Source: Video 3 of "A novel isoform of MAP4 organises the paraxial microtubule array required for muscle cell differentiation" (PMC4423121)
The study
The authors examine how microtubules are arranged and how they move in cultured mouse C2C12 muscle cells before and during differentiation, and test what motor proteins and isoforms of the microtubule-associated protein MAP4 do in this.

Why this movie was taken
It is one of a set of photoactivation movies comparing cells at different stages or after motor depletion. This live cell is 94 h after induction of differentiation, with no depletion mentioned. It expresses photoactivatable GFP-tubulin (paGFP-Tubulin), which becomes fluorescent where it is hit by 406 nm light. Bar-shaped patterns were activated perpendicular to the microtubules, so bright signal reports tubulin marked in those bars. mCherry-Tubulin was used to choose the regions but does not appear to be shown. Single greyscale panel, Deltavision microscope at 37°C, deconvolved. The printed clock runs from −8.23 s to 160.68 s over 20 frames (about 9 s apart on average); negative time is presumably before activation. Scale bar 10 µm.

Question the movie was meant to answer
What happens over time to the position, shape and brightness of the marked microtubule segments in a cell at this stage?

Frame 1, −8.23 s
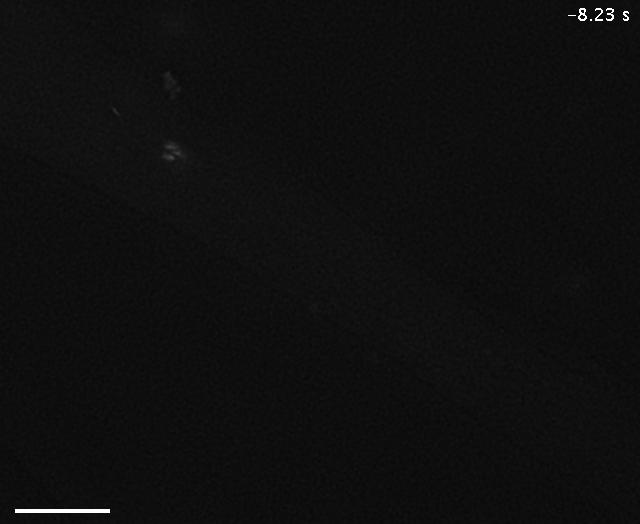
This is a living C2C12 muscle cell four days into differentiation, probably an elongated myotube, although no nuclei can be seen here to confirm fusion. In differentiating muscle, microtubules are known to leave a mainly centrosomal arrangement, become nucleated largely from the nuclear envelope, and run in bundles parallel to the long axis. Each is a polymer of tubulin dimers that grows and shrinks at its ends, while MAP4 binds along the lattice and kinesin and dynein can carry cargo on it or slide one microtubule against another.

The experiment will light up paGFP-tubulin in bars across this array. Marks on polymer can then report transport (a bar that shifts, splits or smears along the axis) or turnover (a bar that fades in place), whereas marked free dimers should diffuse away within seconds.

At present the tubulin is still unmarked: the microtubules are invisible, and only after strong brightening does a faint haze trace the cell as a diagonal strip roughly 10 µm across. That haze is probably autofluorescence plus slight background from unactivated paGFP. The few compact bright clumps predate activation, so they are probably autofluorescent granules or aggregates, and should not be read as marked microtubules later.

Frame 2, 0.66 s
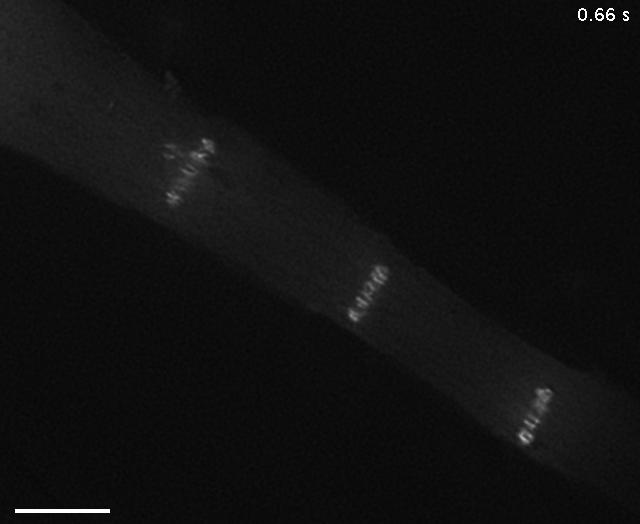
The 406 nm pulses have now marked the microtubules, turning paGFP-tubulin fluorescent in three bars about 22 µm apart along the cell. Each bar resolves into short, separate streaks 1-2 µm long lying roughly along the cell axis. This fits a cross-section through many near-parallel microtubules or small bundles, with darker gaps between them. Some streaks tilt or appear to cross, so the alignment is not perfect.

A faint glow also fills the cell out to its edges. It is much stronger than before activation, so most of it is probably newly activated free dimers that had already diffused out of the bars. It is brightest at the wide end, well away from any bar, which suggests a thicker cell there or some stray activation as well. The clump beside the first bar was present earlier and is not marked polymer.

The bars are still compact, giving the starting position for any later transport or turnover.

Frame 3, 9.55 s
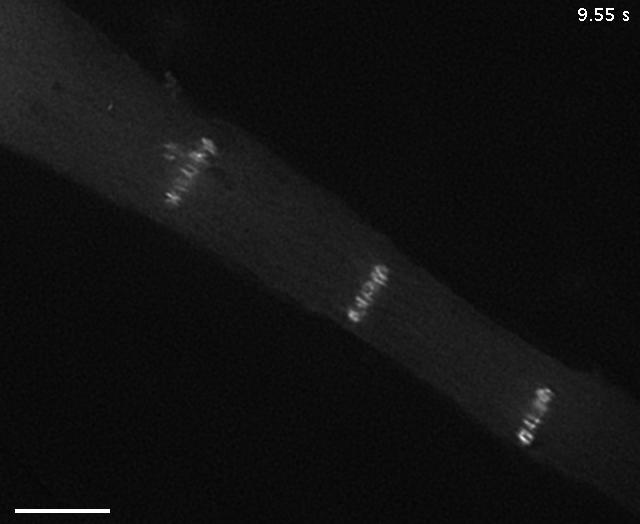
The marked microtubules hold their positions over these 9 s. All three bars stay where they were activated, and most streaks can be matched one to one with those in the previous frame, so neither the array as a whole nor most of its bundles has slid by more than a few tenths of a micrometre. That is far less than the several micrometres a kinesin running unhindered at its known speed would cover, though slower sliding could still emerge later.

The bars brighten by about a quarter to a third instead of fading. An unmarked clump outside the cell brightens just as much, so this is probably an imaging change and not new marked polymer. There is no sign of loss, but dynamic microtubules in other cells typically turn over in minutes, so this interval is too short to judge stability.

The haze of presumably free dimers brightens too. It gains least in the wide part and most, nearly doubling, in the narrow part beyond the third bar, as expected if free dimers are still spreading along the cell. Small dark patches now stand out within it, probably organelles or vacuoles that exclude tubulin.

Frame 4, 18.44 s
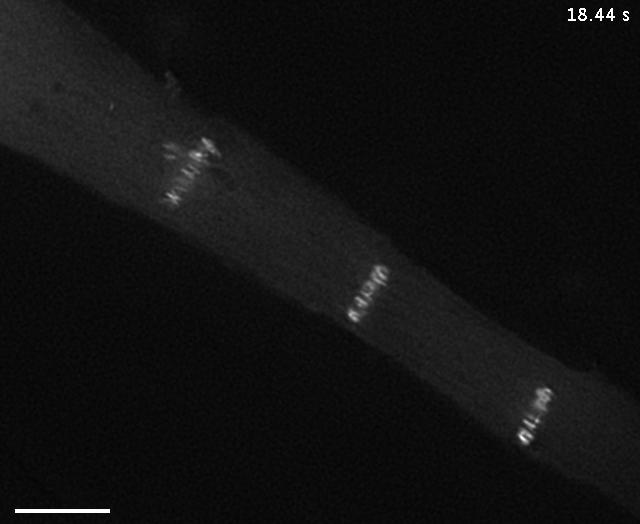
Most marked microtubules are still held in place, but one or a few at the cell-edge end of the first bar may have begun to move. There the outermost streak reaches about half a micrometre further along the cell axis, toward the narrow end, while its other end stays put, and the neighbouring streaks barely shift. If real, this would be about 0.05 µm/s, well below the speed of an unhindered kinesin. A marked segment sliding out of a bundle, perhaps against motor load or crosslinks, could do this, but so could a bend or tilt bringing more of it into focus. Growth alone could not readily do so, because most new dimers would be unmarked. Further travel in the same direction would favour sliding.

The other two bars keep their positions and streak patterns, and all three remain bright, with no clear sign of turnover. The haze of presumably free tubulin is also largely unchanged, so most of its redistribution was probably early.

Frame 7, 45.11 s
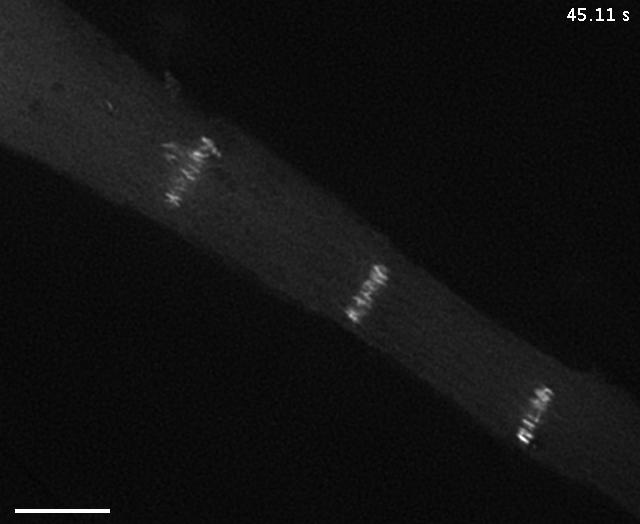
The microtubules stay anchored through these 27 s. All three bars keep their spacing and most of their streaks, and none splits or sends marked segments out along the cell axis. The outermost streak of the first bar has stopped where it was at 18 s. At its apparent 0.05 µm/s it would have gone over 1 µm further, so this weakens my sliding suggestion and makes a bend or tilt into focus, or a brief slip that was then arrested, more likely.

Such stillness could mean that few motors are pulling on these microtubules, that opposing motors balance, or that crosslinks hold neighbours together, perhaps involving MAP4. This movie alone cannot tell these apart.

Some streaks in the first bar look slightly thinner and dimmer, but they remain in place. That could be early depolymerization of a few microtubules, although bleaching or a focus change would look the same. Most marked polymer clearly survives to 45 s, so rapid turnover of the bulk of the array is unlikely.

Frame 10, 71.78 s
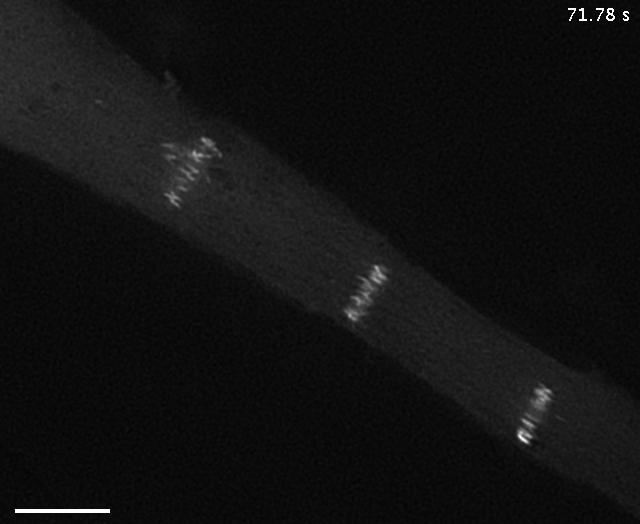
The bulk of the microtubule array stays locked in place, with all three bars holding position to within about 0.15 µm beyond 70 s. Any sliding is confined to a minority of microtubules. A faint streak comes into view beyond the third bar between 45 and 54 s, already about 2.5 µm from the middle of the bar, and then stays there, so its arrival could be a quick slide or a marked segment rising into focus. Late in the interval another faint streak appears about 1 µm out of the first bar, toward the narrow end, and a thin prong begins to project from the second bar toward the wide end at 72 s. These could be single marked microtubules slipping from their neighbours; the last two need to persist to count.

A small bright body in the wide part of the cell, several micrometres from the first bar, does move. It creeps about 1.3 µm away from that bar between 45 and 72 s, roughly 0.05 µm/s, lengthening into a curved streak and then shortening. It was already bright before activation, so it is probably an organelle or fluorescent granule and not a marked microtubule.

Streaks in the first bar look somewhat thinner, but most persist, so turnover remains modest, and bleaching could explain some of the loss.

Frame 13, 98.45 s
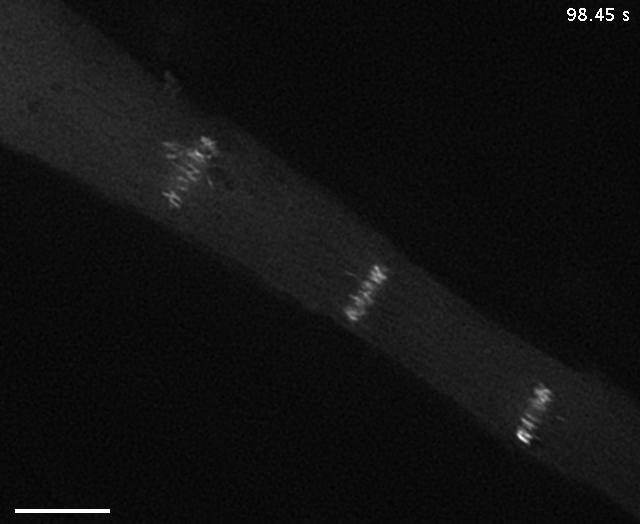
A few single microtubules, or thin bundles, now appear to slide out of an array that otherwise stays anchored. The prong on the second bar separates and moves toward the wide end, advancing about 1.2 µm between 72 and 98 s, or 0.04-0.05 µm/s. The faint streak beside the first bar has persisted and moves about 0.6 µm toward the narrow end. This outward travel supports sliding over a mere focus change. The opposite directions would fit motors acting on microtubules of mixed polarity, though neither polarity nor motor type is visible here. The streak beyond the third bar stays put, so it shows no sliding.

The second and third bars keep their place and width, so most of their microtubules remain held. The first bar holds its place too, but broadens along the axis from about 1.7 to 2.0 µm, as if some of its streaks are slipping slightly past each other, although defocus could add to this. All three bars fade modestly. The extended tip at the cell-edge end of the first bar shortens and vanishes between 81 and 98 s. That microtubule may have bent or tilted out of focus, or its end may have depolymerized. The moving body in the wide region is gone by 81 s.

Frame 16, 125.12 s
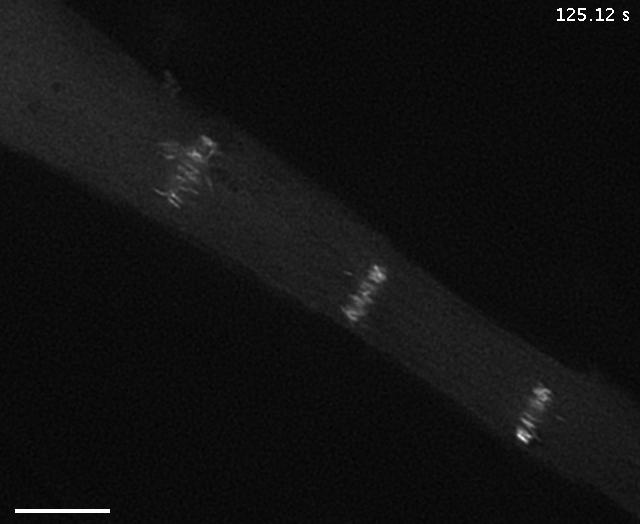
The anchored array persists, but a new excursion starts in the first bar. At the end opposite the streak that extended earlier, a marked microtubule, or thin bundle, pushes about 0.9 µm toward the wide end of the cell, mostly between 107 and 125 s at roughly 0.04-0.06 µm/s. Its trailing part still overlaps the bar and looks slightly bent, so motor-driven sliding against a crosslink is plausible, though a curved segment tilting into focus could contribute.

At the other end, where the extended tip was lost, a marked segment bows into a hook at 107-116 s and then lies across the cell axis, linking two neighbouring streaks. A microtubule pushed along its length while held at one end would buckle like this, although a slow rotation into focus is possible.

The earlier escapees have nearly stopped. The streak ahead of the second bar gains only about 0.1-0.2 µm, and the one on the narrow side of the first bar holds position. Short bouts followed by arrest suggest that motors engage only briefly, or that crosslinks and crowding soon stop the microtubule.

The second and third bars stay compact. All three bars are fading, the first most, and faster than the haze around them, so bleaching alone does not explain it; some depolymerization or defocus probably adds, but wholesale turnover is not seen.

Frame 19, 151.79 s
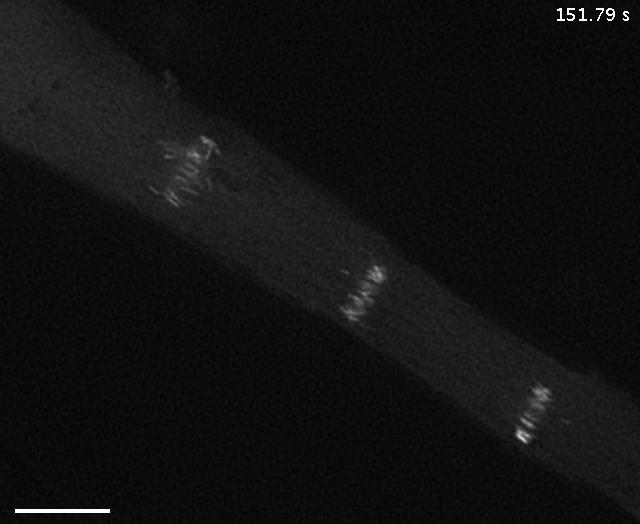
The bulk of the microtubule array remains held in place, while a few single microtubules or thin bundles keep creeping out of it in short steps. The one leaving the first bar toward the wide end is nearly still until 134 s, then gains about 0.3 µm by 143 s and a little more by 152 s. Its trailing end has now largely cleared the bar, so the whole segment has shifted, which favours sliding over a tilt into focus. The streak ahead of the second bar creeps about 0.4 µm the same way.

The streak beyond the third bar, which I had called stationary, jumps about 0.5 µm toward the narrow end after 143 s, though one step needs confirmation. Stop-and-go travel in both directions fits motors intermittently overcoming crosslinks on microtubules of probably mixed polarity.

At the other end of the first bar, the segment lying across the axis persists, and a faint outward tip shows again where the extended tip had vanished. That makes bending or tilting a better explanation for the earlier loss than depolymerization.

All three bars keep their place to within about 0.3 µm. They continue to dim slowly, but most marked polymer survives past 150 s, indicating slow turnover for the bulk.

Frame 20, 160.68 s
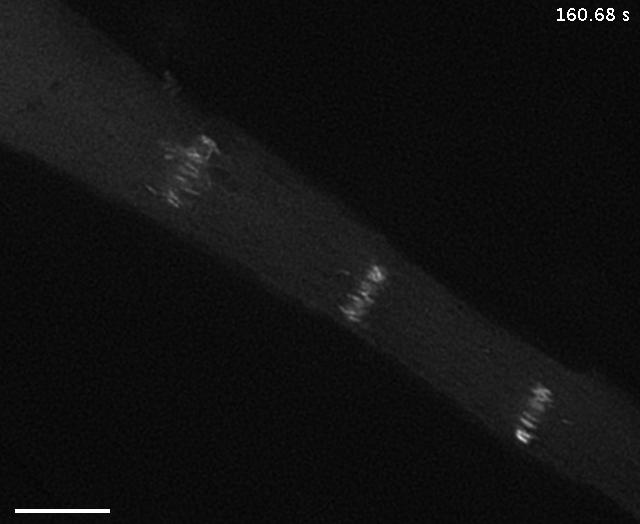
The microtubule array ends the movie as it began, mostly anchored, with only a few single microtubules or thin bundles sliding out. The one leaving the first bar toward the wide end takes another step of about 0.3 µm (roughly 0.03 µm/s), with its leading and trailing ends moving together. A clear gap now separates it from the bar, which strengthens the case for sliding of the whole segment. The streak beyond the third bar keeps its new position, so its last jump was probably a real step, now slowed. The one ahead of the second bar is fainter and barely advances.

The first bar keeps its place, while the second and third have together crept only about 0.25 µm toward the wide end since the start, perhaps a slight shortening of the cell between them and the first bar. All three have lost about a quarter of their marked signal since it peaked near 27 s, against about 15% for the surrounding haze, so bleaching is probably joined by modest depolymerization or defocus. The first is also the broadest, and the curved streak on its narrow side has nearly faded. Over 160 s, then, most marked polymer neither moved far nor turned over. Crosslinking, perhaps involving MAP4, or balanced motor forces could hold it while motors occasionally free single microtubules, but only perturbing these proteins could tell.

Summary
In this C2C12 cell, four days into differentiation, near-parallel microtubules form an array along the long axis. The 406 nm pulses marked three short cross-sections of it by 0.66 s, about 22 µm apart, while a haze, probably free paGFP-tubulin dimers, filled the cell. Most marked polymer then stayed put: the bars held position to within about 0.3 µm and kept most of their streak pattern to 160.68 s.

A few single microtubules or thin bundles left this held array. One drew ahead of the second bar from about 72 to 98 s, and another pushed out of the first bar from about 107 s and separated by 152-161 s. A third streak, beyond the third bar, stepped outward after 143 s. They moved at roughly 0.03-0.06 µm/s, with pauses. At the other end of the first bar, a marked segment bowed into a hook at 107-116 s and came to lie across the axis.

All three bars faded slowly after about 27 s, and bulk turnover was slow. Crosslinks, perhaps including MAP4, or opposing motor forces could hold most microtubules while motors occasionally slide one free. None of these proteins is visible here.

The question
The marked segments mostly hold their position, with no splitting or wholesale spreading. The second and third bars stay about 1.5 µm wide, creeping only about 0.25 µm toward the wide end; the first broadens from about 1.6 to 2.2 µm as some streaks slip out of register, perhaps with some defocus. A small minority slide out: 125.12 and 160.68 s show streaks leaving the first and second bars toward the wide end, and one beyond the third bar toward the narrow end, each within about 3 µm of its bar.

The position and shape answer is clear for this cell. Brightness first rose until about 27 s, together with an unmarked clump outside the cell, so that rise is probably an imaging change. Each bar then lost about a quarter of its signal, against about 15% for the haze. Bleaching therefore probably explains part of the loss, and depolymerization or defocus the rest.

In the companion movie of an undifferentiated myoblast, the main bar widens from about 2.2 to 3.5 µm within 100 s and breaks into scattered curved pieces, so the microtubules here look much better held. One cell of each kind, differently shaped and imaged, cannot prove that differentiation is the cause, or show which proteins control it.

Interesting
1. Neighbouring microtubules behave differently: a few slide while those beside them stay fixed. The sliders may lack crosslinks or be short. I am fairly confident of the difference, not its cause. MAP4 isoform depletion, with faster imaging and filament-length measurement, would test this.

2. Sliding is stop-and-go and goes both ways, which suggests intermittent motor engagement on microtubules of mixed polarity. In fly neurons, kinesin-1 slides antiparallel microtubules apart but only crosslinks parallel ones (model in PMC4739764), so both sliding and holding could come from one motor. The pauses are fairly convincing; the polarity reading is a guess from a few streaks. Imaging EB comets in the same cell would give polarity, and depleting kinesin-1 or dynein would test the motors.

3. The small body in the wide region was already present at −8.23 s, so it is unlikely to be a photoactivated microtubule fragment. It shifted about 2 µm by 71.78 s, so it may be a granule or organelle carried slowly while the array stayed still. My confidence is moderate that it is the same object, low on its identity. Organelle dyes, plus brief nocodazole to remove microtubules, would test this.

